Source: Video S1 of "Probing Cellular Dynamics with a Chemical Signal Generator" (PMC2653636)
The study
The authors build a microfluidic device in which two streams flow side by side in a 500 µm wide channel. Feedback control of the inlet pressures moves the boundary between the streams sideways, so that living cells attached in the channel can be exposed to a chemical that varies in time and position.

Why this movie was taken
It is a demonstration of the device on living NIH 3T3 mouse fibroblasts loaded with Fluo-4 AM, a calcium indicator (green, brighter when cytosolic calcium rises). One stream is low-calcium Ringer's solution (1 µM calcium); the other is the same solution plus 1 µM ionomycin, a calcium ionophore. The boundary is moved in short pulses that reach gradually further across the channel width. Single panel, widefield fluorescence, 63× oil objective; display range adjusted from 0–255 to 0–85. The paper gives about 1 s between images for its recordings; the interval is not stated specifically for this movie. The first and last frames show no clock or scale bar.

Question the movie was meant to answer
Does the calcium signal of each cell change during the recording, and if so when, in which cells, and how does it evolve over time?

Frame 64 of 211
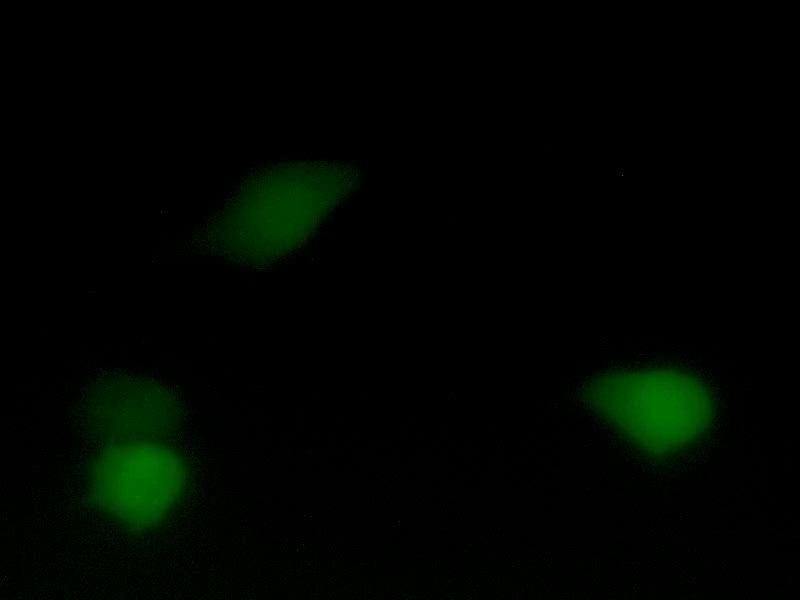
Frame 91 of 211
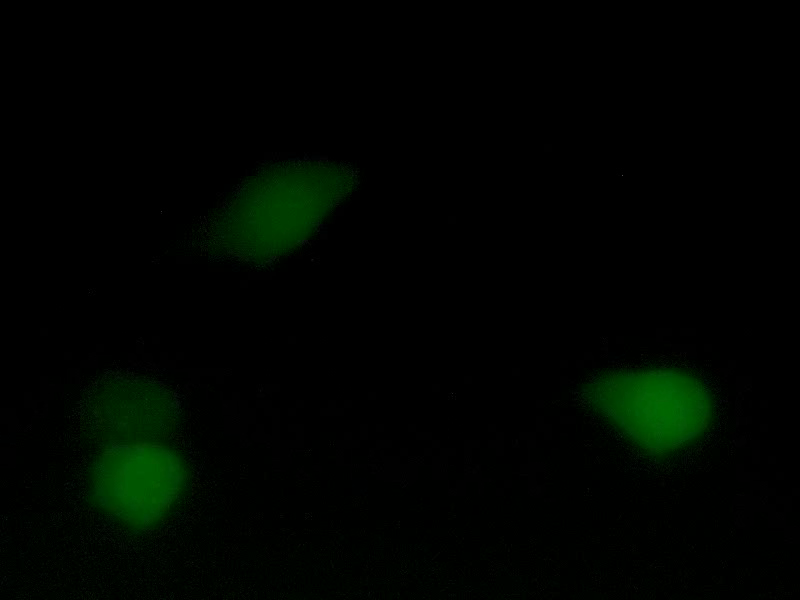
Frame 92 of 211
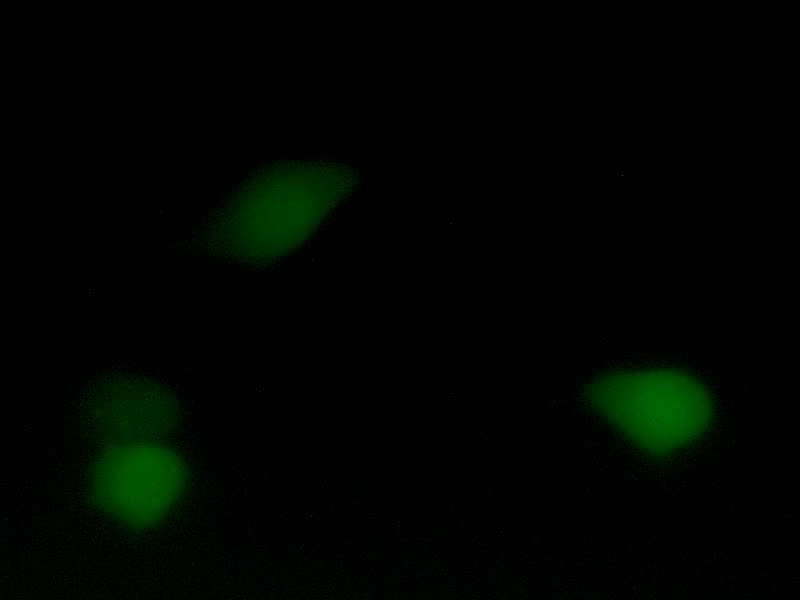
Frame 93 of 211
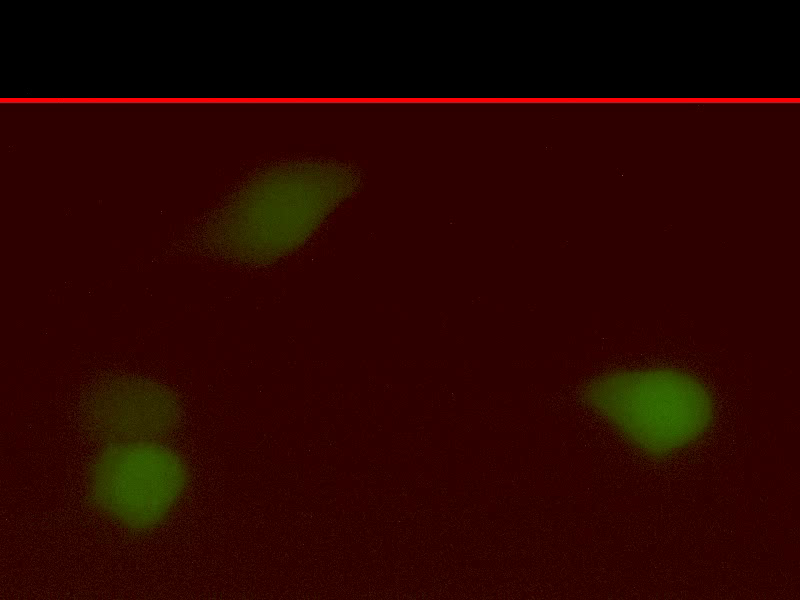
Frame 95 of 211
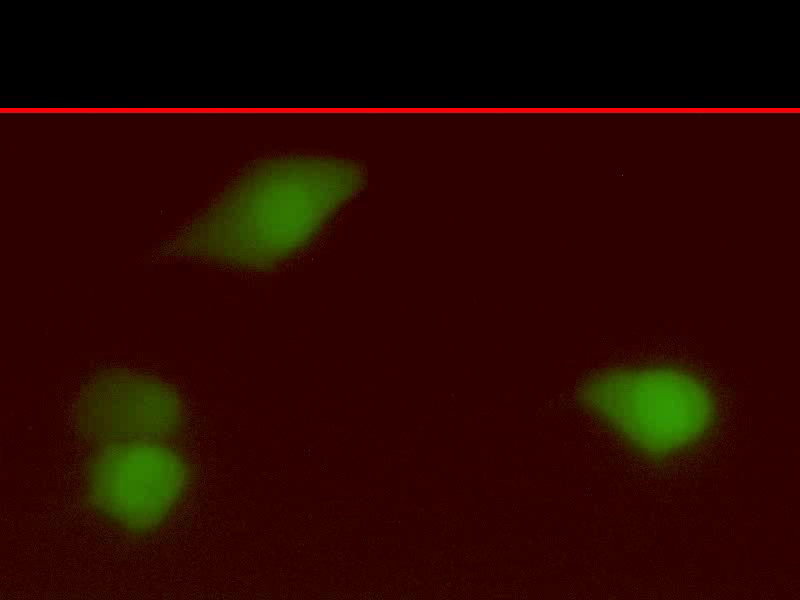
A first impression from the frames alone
Recovery keeps one pace whatever the size of the rise or the number of doses. Seen, from the notes: half of each rise is lost in roughly 16–20 frames, with time constants near 22–30 frames, in cells whose first rises differed about twofold and in a cell new to ionomycin. Established: pump rates vary between cells and depend nonlinearly on calcium, and ionophore must leave the membrane before its leak stops. Inference: a common step outside the cells' own pumps, such as ionomycin washing out of the membranes or slow clearance near the channel floor, may set the pace, so the trace would report drug removal more than calcium handling. Similar pumps working in their linear range could give the same result.

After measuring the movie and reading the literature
Similar recovery pace, cause untested
Four fibroblasts in one movie lose their drug-induced calcium-dye signal at nearly the same pace whatever the size of the rise, and a second movie agrees only in the late part of the fall; whether the cells' calcium pumps or drug leaving the membrane sets that pace cannot be told from these recordings.

The tests that would name the cause are missing. Neither movie changes flow speed, adds albumin or blocks pumps, and the dye's saturation was not measured. What follows is description plus inference.

Fibroblasts loaded with Fluo-4 met roughly four-second ionomycin exposures. The reader noticed that brightness then falls at one pace whatever the rise or dose, and suggested drug removal sets it.

In this movie the description largely holds: 11 of 11 falls in 4 of 4 cells have time constants of 23-31 s, spread 10%, unrelated to rises of 17 to 96 grey levels. One shared constant fits almost as well as eleven (residual ratio 1.12), while the same fit separates simulated constants of 12 to 50 s. Saturation of the camera, repeated frames and drift do not explain it. 'One pace' is still too strong: fall 2 is slower than fall 1 in 3 of 3 cells, clearly in 2, and the Top cell is fastest when baseline is fixed. If the dye were near saturation, the sameness would not carry over to calcium (spread 21-54%).

Video S2 gives a mixed answer. After one shared withdrawal, whole falls differ widely: 9 to 47 s in five cells, 21 to 47 s without the weakest responder. Much of that is early shoulder. In the tails, 4 of 5 cells lie between 17 and 25 s, with a shared value of 21.3 s against 22.4 s in S1. These tails differ beyond fit error, but modestly. Fig. 2e likewise shows unlike first falls that later converge. So a common late pace survives and a common overall pace does not.

Slow clearance in fluid at the floor is excluded on scale: a few tenths of a second, with assumed viscosity and field position. Drug retained in membranes is not excluded. In a linear chain, drug exit and calcium clearance can be exchanged without altering the trace, which also makes the authors' argument for brief wash-out suggestive only. I give retention about 20%, because the late tails agree between movies but early falls do not.

Ordinary clearance, about 70%, needs nothing unusual: HEK-293 cells clear calcium exponentially in 37 s with no ionophore to remove, pump abundance changes decay rate, and saturable dye or pumps could make the shoulders.

The paper plots two of these cells in Fig. 4b, calls the responses similar and repeatable, and credits intrinsic mechanisms. Only the rates are added here. They describe nine cells in two recordings, and no wider group.

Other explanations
1. Ionomycin leaving membranes slowly: about 20%. For: common late tail of 21-22 s in both movies; a fast+slow chain fits first-pulse S1 falls with poles 0.8-1.3 and 24.5-26.6 s, and swapping drug exit with pumping gives the identical curve. Against: whole-fall spread in S2 and Fig. 2e; RU v RR tails differ. Untested: no albumin or drug measurement. 
2. Slow clearance in the fluid near the floor: about 1%. Wall shear 3.75 Pa and D 2.7e-10 m2/s give 0.1-0.25 s at 2-7.5 mm and under 0.4 s anywhere in the 10 mm chamber (viscosity 1 mPa.s and field position assumed). Desorption from PDMS is not covered. 
3. Dye curve as main source of the apparent sameness: about 7%; as a cause of S2 shoulders it is likely. Correcting at 3x maximum brings four S2 cells to 17.1-26.8 s, Top stays 7.4. Against as whole story: S1 brightness falls agree across first-rise peaks of 1.4 to 2.65 times baseline. 
4. Fit, bleaching, drift or clipping artefact: about 2%. 
5. Fall 2 slower than fall 1: seen in 3 of 3 cells, clear in 2; cause untested.

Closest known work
Nearest: PMC2653636 (opened, source): plots two of these four cells, calls the responses similar and repeatable, and credits intrinsic mechanisms; differs in having no rates. 
PMC10083721 (opened, passages): HEK-293, first-order clearance, tau 37 s, thapsigargin present; same tens-of-seconds exponential without ionophore removal; differs in cell, dye and protocol. 
PMC11234650 (opened, passages): PMCA4b speeds decay about 2.5-fold; store-operated entry, no ionophore pulses. 
PMC12368035: abstract only, not opened. 
Left as new: only the numbers (11 falls, CV 10%; late tails near 21-22 s in two movies). No ionomycin-pulse recovery study in fibroblasts surfaced in ten searches, which covers open papers' titles and abstracts only.

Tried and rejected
My first reading, that Video S2 refutes a shared clock: narrowed, since the spread lies mainly in early shoulders and one weak cell. Fig. 3 as contrary evidence: dropped, different exposure. Peak-started fits (systematic residuals). Amplitude as driver of tau (r = -0.07). Slope at matched brightness: no consistent direction between cells. Two-pole fit cannot assign poles, and is poor for pulses 2-3 (rmse 0.6-2.3) because earlier decay was unmodelled. Break in the rise at withdrawal (LL 14.5 to 4.6 grey levels/frame) as proof of brief wash-out: rejected, the swapped chain gives the same break.

